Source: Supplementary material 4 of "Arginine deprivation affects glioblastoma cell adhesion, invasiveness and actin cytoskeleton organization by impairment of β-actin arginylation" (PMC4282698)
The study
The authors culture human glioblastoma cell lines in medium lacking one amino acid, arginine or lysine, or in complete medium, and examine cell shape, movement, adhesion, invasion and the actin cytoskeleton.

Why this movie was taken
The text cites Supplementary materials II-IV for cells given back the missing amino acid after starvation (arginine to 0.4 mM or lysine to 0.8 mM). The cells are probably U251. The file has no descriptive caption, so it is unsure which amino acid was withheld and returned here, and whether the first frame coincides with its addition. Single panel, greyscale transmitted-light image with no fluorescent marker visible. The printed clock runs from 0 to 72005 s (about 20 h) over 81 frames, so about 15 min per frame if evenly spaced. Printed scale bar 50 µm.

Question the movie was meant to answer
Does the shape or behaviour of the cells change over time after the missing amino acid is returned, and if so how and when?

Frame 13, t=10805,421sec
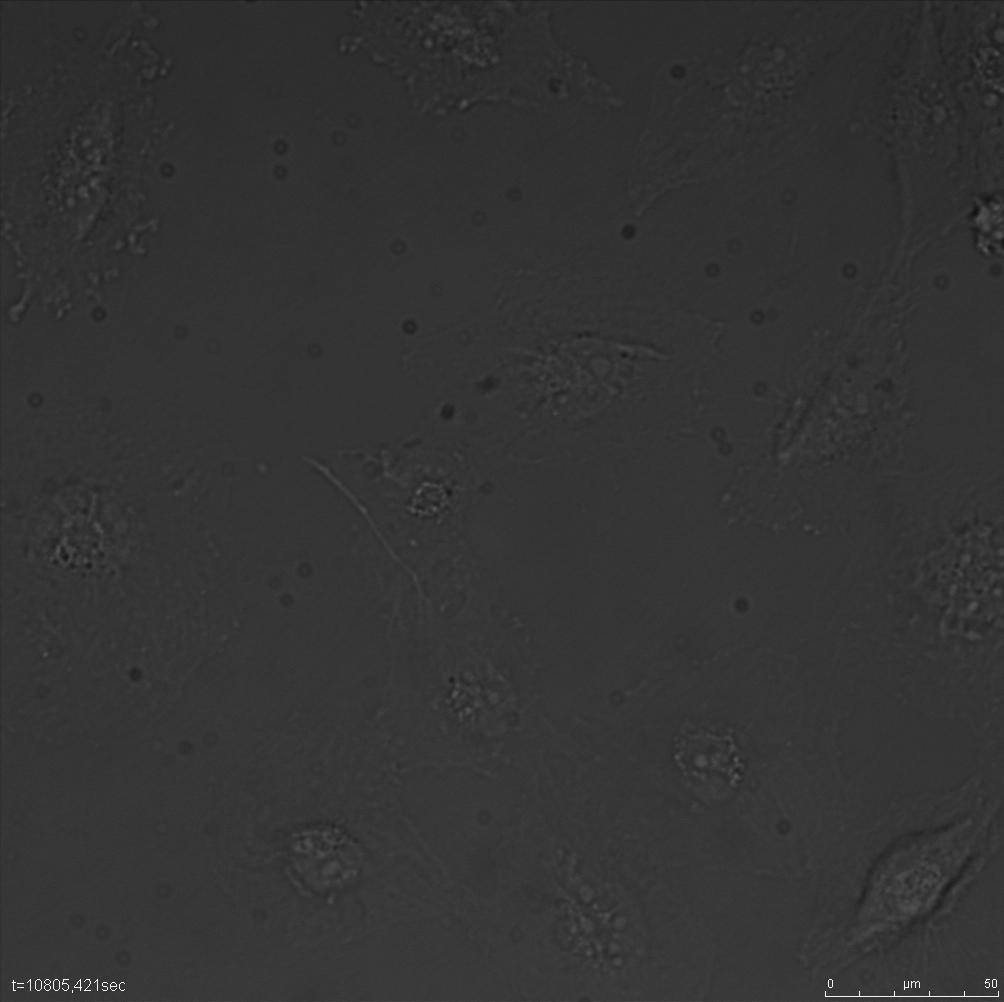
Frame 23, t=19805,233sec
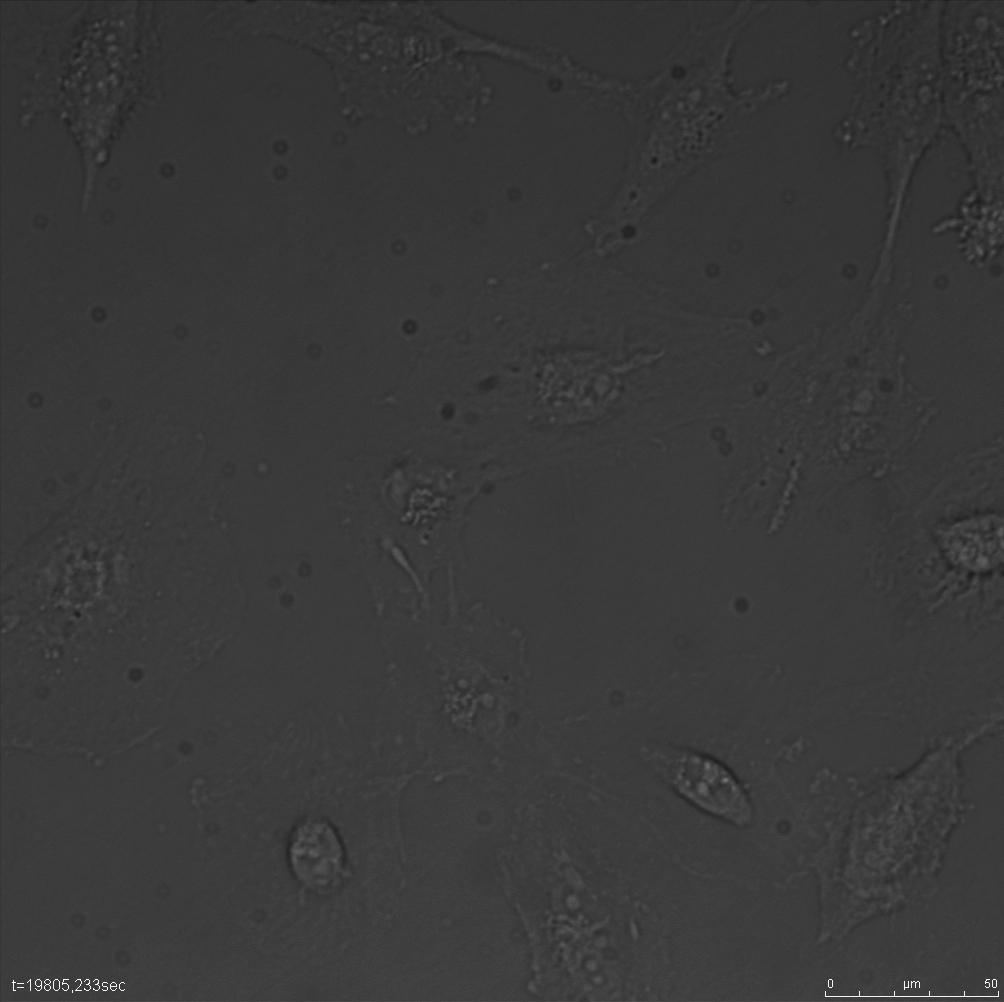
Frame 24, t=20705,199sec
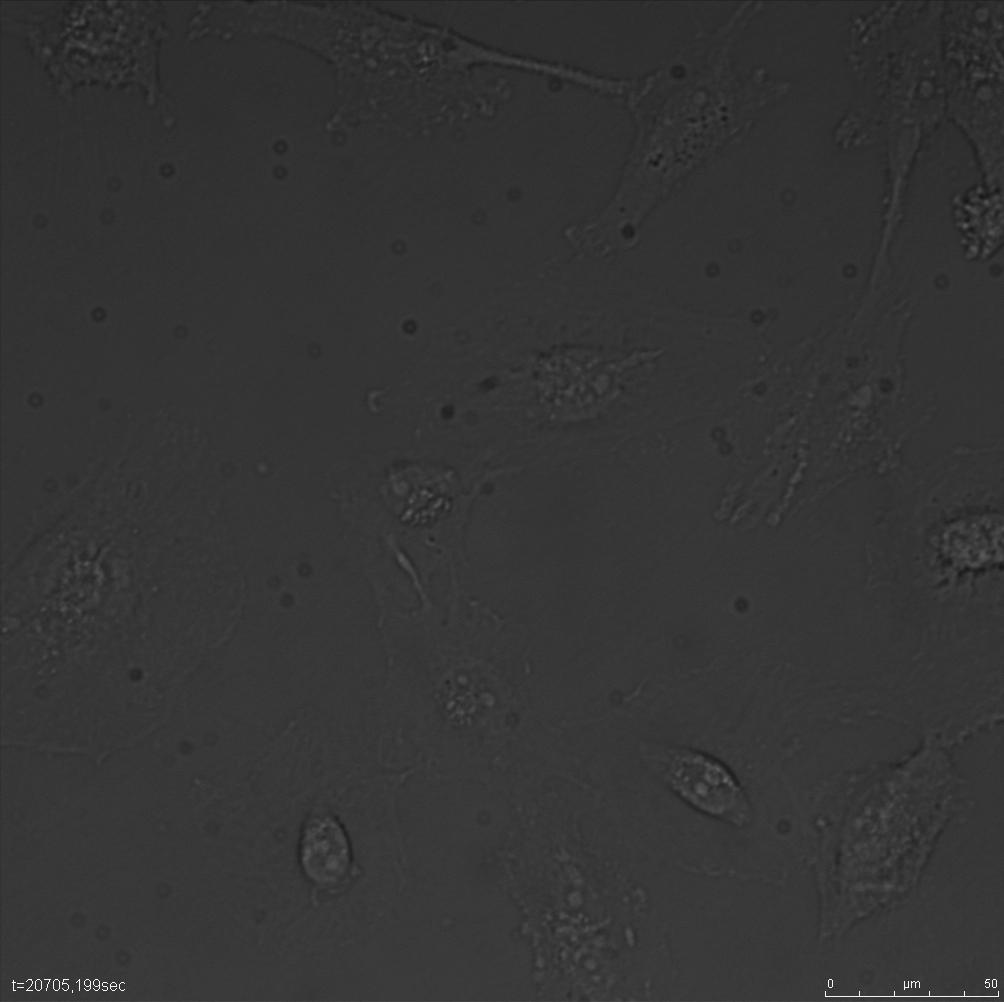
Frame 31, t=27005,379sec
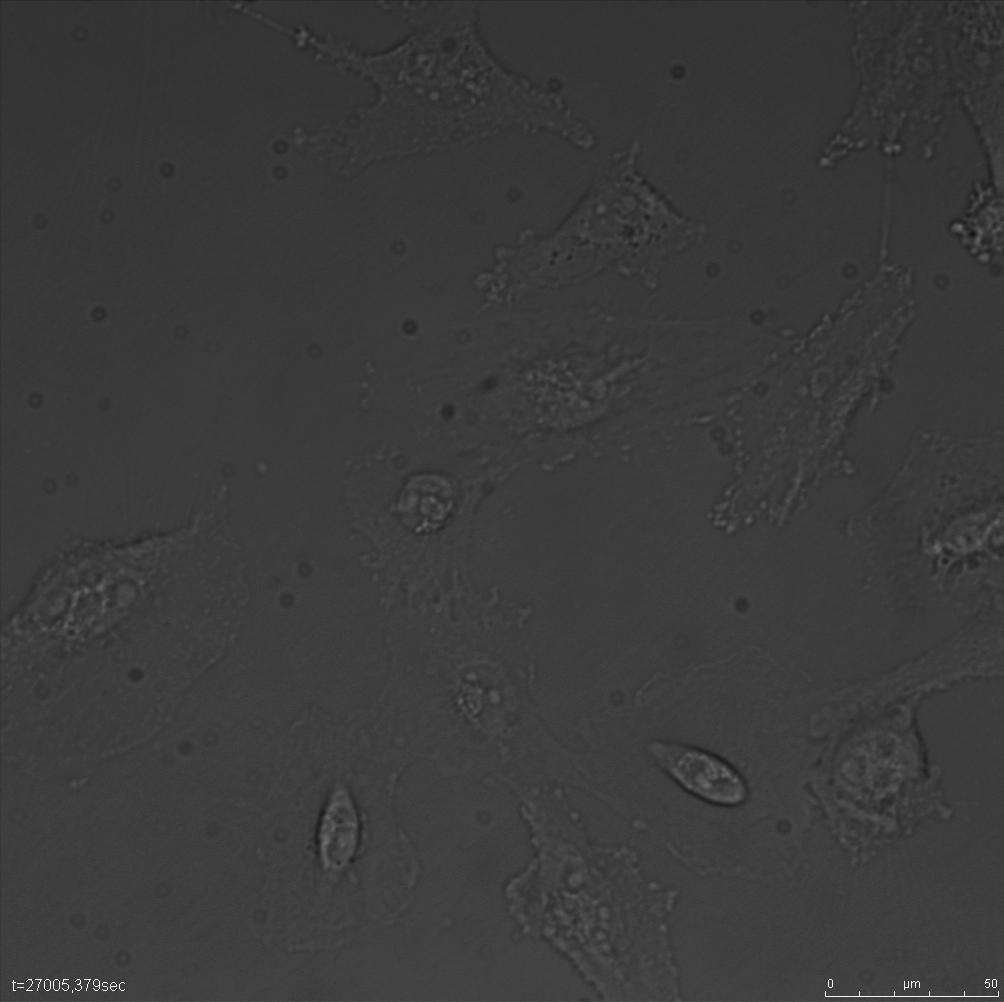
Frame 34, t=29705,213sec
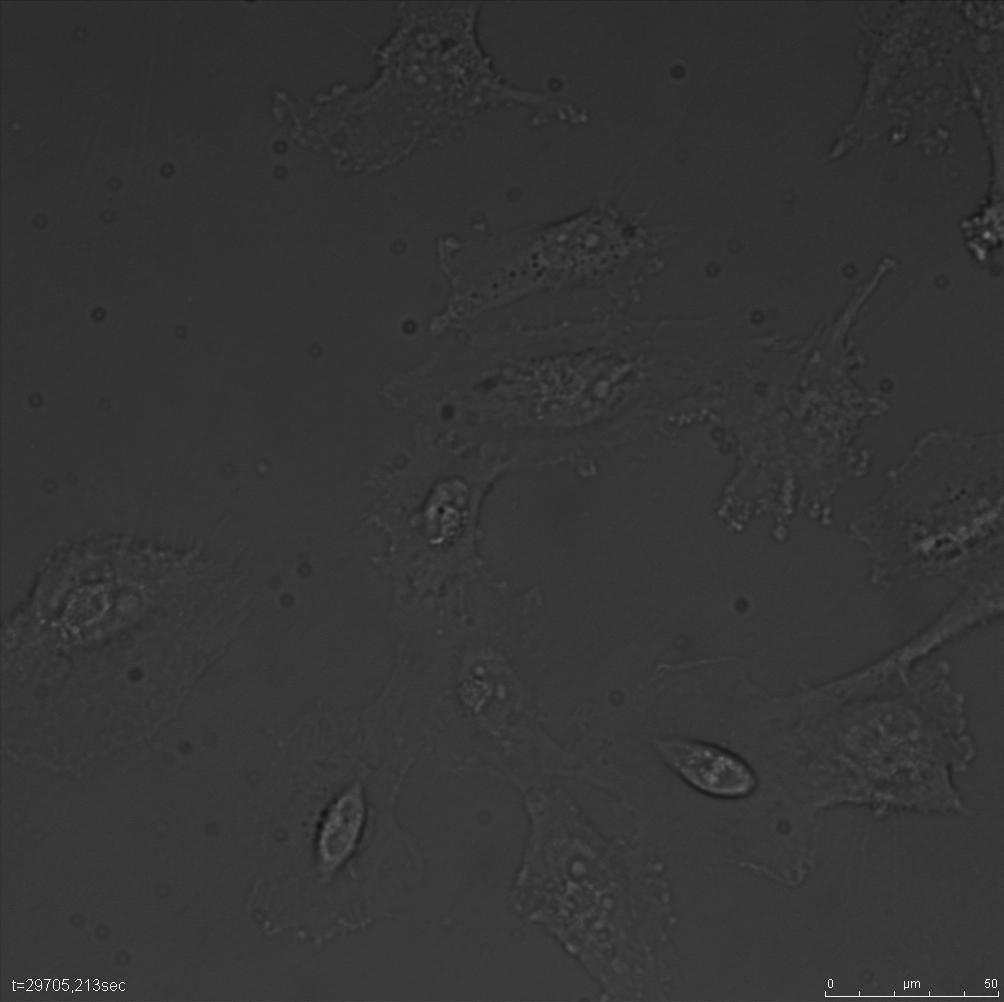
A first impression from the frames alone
Cell margins change from smooth and nearly invisible to beaded and ruffled, in most cells but at different times. In the first two hours most margins show no texture. Knobbed edges appear on the top-left cell near frame 13 and the lower-right cell by about frames 19-23. They appear on the top and right-middle cells by frames 28-31, and on nearly every cell by frames 33-42, persisting after that. The notes treat each as local ruffling, but together they may be the movie's most general one-way change, while compaction and tail release go back and forth. Reduced β-actin arginylation during arginine shortage is known to be linked to altered lamellae. A delay of hours would suit replacement of modified actin or new adhesion protein, but that link is inference and the withheld amino acid is uncertain.

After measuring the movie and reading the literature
Flat tumour cells' edges turn beaded after refeeding
In a recording thought to follow refeeding, six very flat glioblastoma cells began with faint smooth edges and gained bright beads at different times between about 5 and 12 hours, while two others had knobbed edges from the first frame; this may simply be the return of normal ruffling the authors already describe.

The cause cannot be tested here: the movie does not name its amino acid, and there is no labelled still-starved or time-matched fed recording. What follows concerns the visible edge change.

Glioblastoma cells normally carry a ruffling front. The source paper says arginine-starved U251 cells lose the wide front and regain the control phenotype 'already 3 h' after arginine returns, citing this movie series. The first reader saw margins go from smooth to beaded in most cells.

After flat-fielding and removing optical dust, 6 of 8 followed cells do start with a faint smooth rim and become beaded; 2 of 8 do not fit. Three of the six were measured. The lower cell had 0.00-0.32 beads per 10 µm up to 6 h and 1.81 at 8.25 h; the right-middle cell rose from 0.20 at 2.25 h to 2.33 at 7.5 h; the left cell from 0.00 to 1.24 at 10.25 h. Four cell-free tracks gave 0.00. Three more cells, judged by eye, changed by about 5 h, by 8-10 h in patches only, and between 9.25 and 12.25 h. Early frames resolve fibres and granules, so focus is an unlikely cause.

Against the claim, the top-left and top cells carry bead-tipped spikes in frame 1, re-spread over 1-2 h and bead again. The change is therefore neither universal nor strictly one-way, and one cell is still smooth at frame 38. The bottom cell, beaded when first traceable, does not rise further. An automatic counter found no rise, though it missed visible beads and is not informative.

Is beading just a by-product of contraction? The lower cell beads while still spread, but the lower-right edge cell is compact before its knobs appear. One case each way leaves this open.

Both sister movies contain ruffled cells at t=0, and one loses its crescents later. They show no matching onset, but without captions they are not controls. The starting cells are broad and flat, unlike the elongated -Arg cells in Figs 2, 3 and 5, and resemble -Lys cells in Fig. 2e.

The likeliest reading, at about even odds, is the return of protrusive edges that the authors already report and show at 48 h. The nearest work opened is that paper itself; PMC7600648 only restates its 3 h recovery in the passages read. What remains is a staggered, later timing in flat cells of one unlabelled movie. The arginylation mechanism is untested by these images.

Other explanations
1. Non-specific shift from a spread, static state to contraction and migration (about 25%). For: the lower-right edge cell is compact at frame 16 before knobs appear at frame 21; the left cell's reach falls roughly from 54 to 31 µm by eye as it beads, leaving retraction fibres. Against: the lower cell beads while still spread. So the order is mixed: 1 cell beads first, 1 compacts first, the others were not ordered. No time-matched control.

2. Recovery from handling or medium change (about 20%). For: top-left, top and central cells are retracted at t=0 and re-spread within 1-2 h. Against: flat cells stay quiet for hours.

3. Focus, contrast or compression artefact (about 5%). Against: zero beads on background tracks, early fine texture resolved, mixed states in one frame.

Identity of the amino acid is a separate question: lysine return remains possible (perhaps 30-40%). For: round flat cells resemble -Lys in Fig. 2e. Against: -Lys cells in Fig. 3 have ruffled rims.

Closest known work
PMC4282698 (source, opened): nearest. Same cells and intervention; lamellipodia return after arginine. Left as new: only the staggered per-cell timing, in one unlabelled movie.

PMC7600648 (opened at passages): U251MG/U87MG; restates the 3 h recovery by citing the source; canavanine disrupts lamellipodia; no refeeding time-lapse in the passages read.

PMC8745564 (opened at passages): arginylation of a beta-actin sensor rises with medium arginine; no cell-edge data in the passages read.

PMC2837401 (opened at passages): states that beta-actin arginylation regulates lamella formation and that Ate1-knockout fibroblasts have defective lamellae; no nutrient return.

PMC7798344 and PMC6929075 (abstract openings only): arginase reduces cancer-cell migration; no refeeding there.

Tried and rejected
Automatic cell masks followed compression noise. The automatic edge-bead counter gave no rise, even a fall in the main movie (nine-frame means 11.9 to 7.1) and a rise late in MOESM3, but it missed beads plainly visible at frames 31 and 50, so it counts neither way. Global sharpness could not separate focus from cell content. Dust dots belong to the optics (correlations 0.68 and 0.93) and cannot report focus. My first draft let one cell suggest that beading precedes compaction; three further cells were then examined and one shows the opposite order.

